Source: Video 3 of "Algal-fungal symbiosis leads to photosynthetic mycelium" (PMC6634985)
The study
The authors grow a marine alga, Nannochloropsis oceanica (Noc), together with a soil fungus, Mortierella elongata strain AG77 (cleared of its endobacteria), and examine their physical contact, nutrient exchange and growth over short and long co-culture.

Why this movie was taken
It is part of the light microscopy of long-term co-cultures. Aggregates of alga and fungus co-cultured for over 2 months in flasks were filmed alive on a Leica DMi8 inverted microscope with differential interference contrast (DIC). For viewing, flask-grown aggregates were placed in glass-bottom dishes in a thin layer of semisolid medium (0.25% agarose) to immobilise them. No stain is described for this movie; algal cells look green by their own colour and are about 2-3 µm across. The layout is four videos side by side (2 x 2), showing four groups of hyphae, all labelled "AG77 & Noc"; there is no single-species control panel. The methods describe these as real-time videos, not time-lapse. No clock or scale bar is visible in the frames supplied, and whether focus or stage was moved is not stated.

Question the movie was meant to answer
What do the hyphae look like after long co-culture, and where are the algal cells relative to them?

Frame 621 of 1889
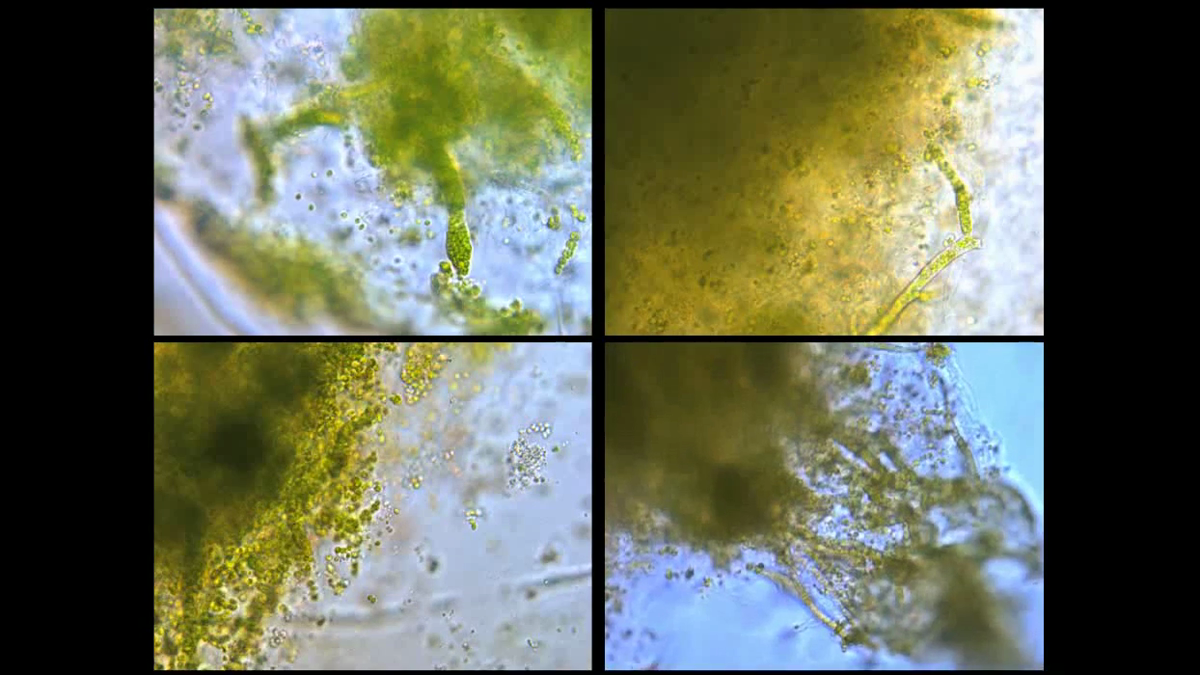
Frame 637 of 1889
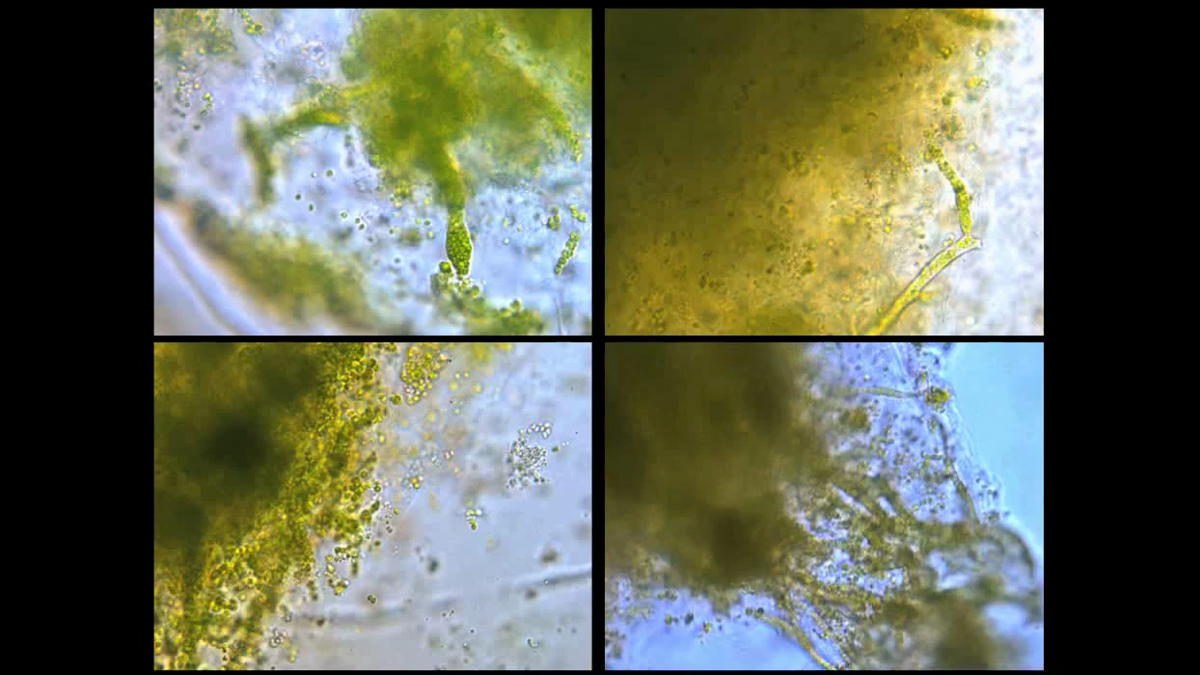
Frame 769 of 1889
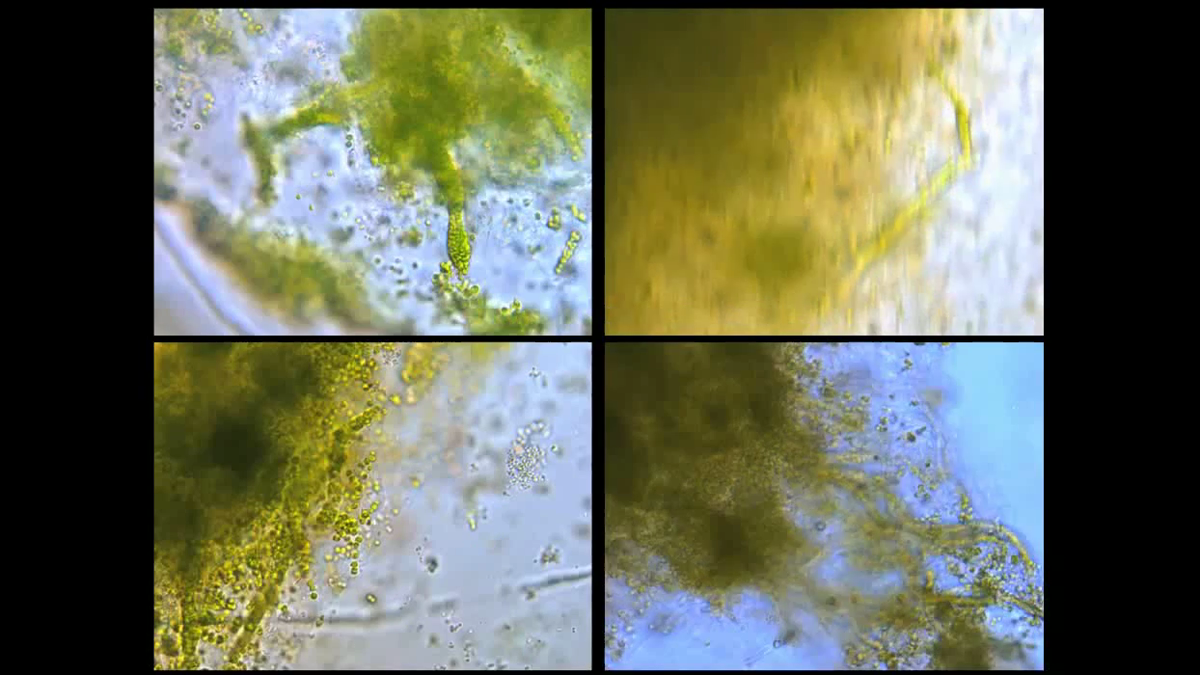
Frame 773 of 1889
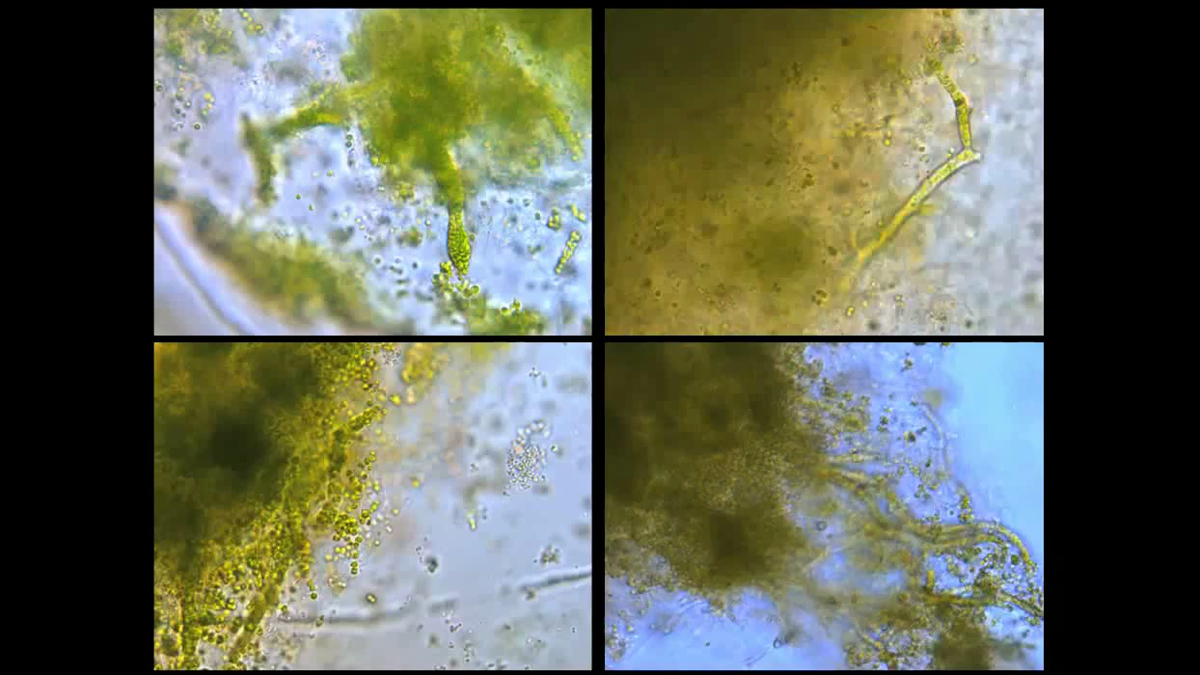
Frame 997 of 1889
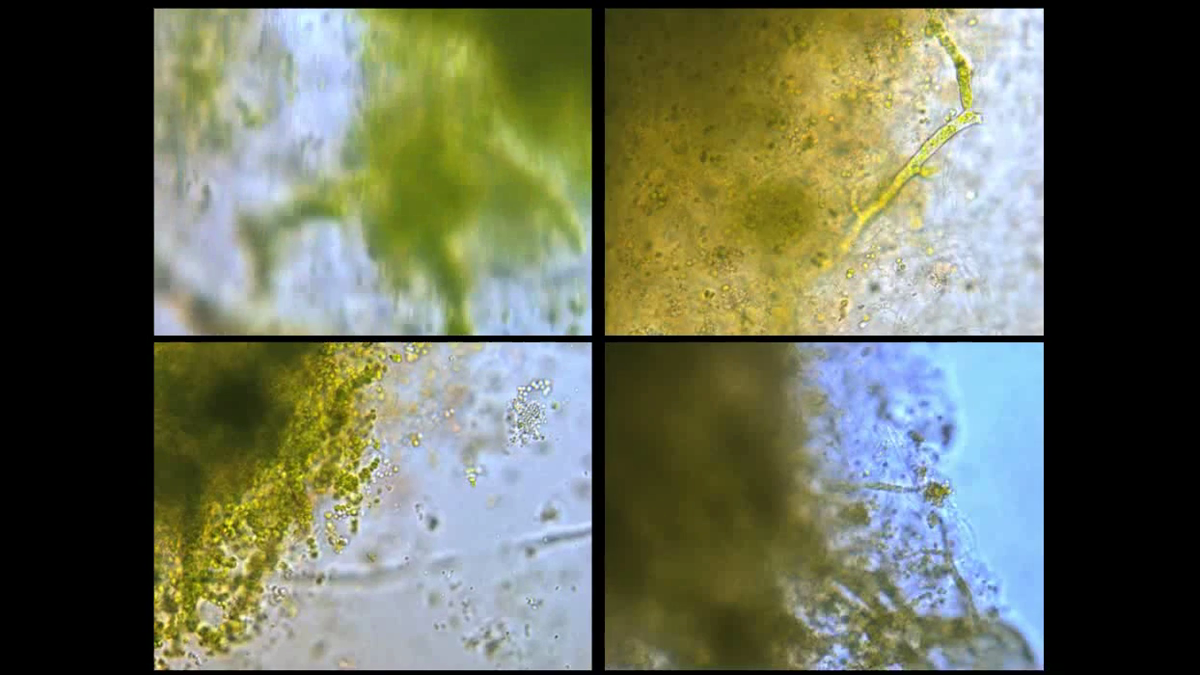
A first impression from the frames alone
One hypha partly filled: spaced bodies between two walls, next to an almost colourless stub. Seen: around 621 and 997 rounded pigmented bodies lie separately between two sharp edges about two algal diameters apart, the upper arm is packed more tightly, and a short nearly colourless stub extends past them at the bend. Inference: partial filling is harder to explain by a surface coat than by algae in a lumen. The sharp change at the bend suggests a barrier such as a septum, a kink or a plug. Mortierella hyphae are known to have few septa, mainly in older parts, so a barrier here would show how algal compartments are bounded.

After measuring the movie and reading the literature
Algae partly fill a branching fungal tube
In one fungal filament, green bodies that look like algae sit in loose clumps in the main tube and more tightly in a narrow-necked side branch; a faint band crosses the neck at some focus settings, so a barrier there is possible but unproven.

Nothing in this movie can prove where the green bodies lie, whether they live, or whether a septum is present: there is no stain and one hypha. In two-month co-cultures the authors describe 'green hyphae', fungal tubes holding algae. The first reader proposed that one of them is partly filled, with a barrier at a bend next to an empty stub.

Partial filling holds for this hypha. Two wall lines, 12.5-13.8 px apart in 4 of 7 readings, enclose clumps of pigment in a tube two to three algal diameters wide. The upper arm is more pigmented in 14 of 14 frames, which are repeat views of one object. Its blue absorbance is 1.35-2.02 times the lower arm's, or 1.67-2.50 per unit width, so a thinner tube does not explain it, though focus changes its size.

The geometry was misread. The upper arm's walls narrow and then flare into both the lower tube and the stub, in 3 of 4 frames measured; it is a side branch with a narrow neck. The stub is the continuation of the parent tube, and is tinted rather than empty: b* 21-29 against -2 to 7 in 14 of 14 frames. Only its last few pixels are clear, behind a flat dark line that may be a cross-wall or a torn rim.

The barrier stays open. Pigment falls at the neck in 14 of 14 frames. A grey transverse band, as strong as the stub-end line in the same frames, appears in 5 of 14 and is weak or absent in the other 9, two of them near-duplicates among the five. I first reported no line there; that was wrong. A septum or plug (about 35%) would give such a band, and so would a simple constriction. Green bodies lie on both sides, so it does not separate full from empty. Contents show no large movement, but near-frozen compressed frames make that test weak.

The paper itself shows partly filled hyphae, some with contents changing across a branch or bend (Figure 4 supplements 4, 5 and 6), and Video 5 does so too: 1 of 4 movies opened. The other T-junction in group 1 has a green short arm, so the pale stub does not repeat. In the passages read I found no neck, septum or broken end discussed as a boundary; searches returned no such study.

Verdict: a real but misdescribed example of something the paper already shows. What is left is one necked branch with a possible cross-band; wall and membrane stain with chlorophyll at many branch points would test it.

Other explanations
Surface coat: about 8%. Against: wall lines lie outside the pigment with clear margins; the two cells truly outside protrude with their own halo.
Separate crossing hypha forms the stub: about 8%. Against: continuous side walls and defocus with the lower tube by 1093. The regional focus curves do not settle it: they are two-lobed and peak at different frames (stub 1069, lower cells 1005).
Upper arm only touches: about 12%. For: rounded end and bright band at 865 and 1041. Against: flaring walls at 661, 693, 793.
Septum or plug at the neck: about 35%. For: band 11-18 units deep in 5 of 14 frames, as strong there as the stub-end line; rounded end; pigment minimum in 14 of 14. Against: weaker in 9 of 14 (0 at 865, 3.1 at 1041); a constriction alone refracts light into such a band; green bodies on both sides, so it does not part full from empty.
Torn, dead tube colonised from its open end: about 25%. For: square end, no rounded tip, no evident lipid droplets. Against: dark line across the end. No vital stain.
Optical packing difference: about 15% that it explains most of it (lowered from 30%). Against: ratio above 1 in 14 of 14 and larger after width correction. For: ratio moves from 1.35 to 2.02 with focus, and the upper arm lies in a somewhat different plane.

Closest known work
Nearest: PMC6634985 (opened), the source: same partners, same green hyphae, partly filled tubes. Left as new: only the description of one necked branch, its transverse band and the truncated parent end.
PMC6634964 (opened): Insight on algae entering hyphae; no barriers in passages read.
PMC6013958 (not opened; abstract opening): same partners, capture of algae; no internalisation there.
PMC2695808, PMC5519613 (not opened): septal closure and compartments in higher fungi; no algae.
PMC3098242 (not opened): retraction septa and empty hyphal sections in a smut; different fungus, no algae.

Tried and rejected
My first statement that no transverse line is seen at the neck: wrong, corrected by checks. No-motion test over 649-665: weakened by near-frozen compressed frames. Blob counting in the tube: 2.8-13 px, no cell count given. First free-cell size (6-11 px): inflated by defocus; chroma size used instead, with clumps in it. Regional focus peaks: two-lobed, peaks differ between regions; not used as proof. Luminance template tracking: fails after about 1050. Neck width at 997: unusable. Video 1 as algae-free control for branch necks: too small. Searches for Mortierella septa: no such study returned, so 'few septa' rests on established knowledge and the paper's remark.

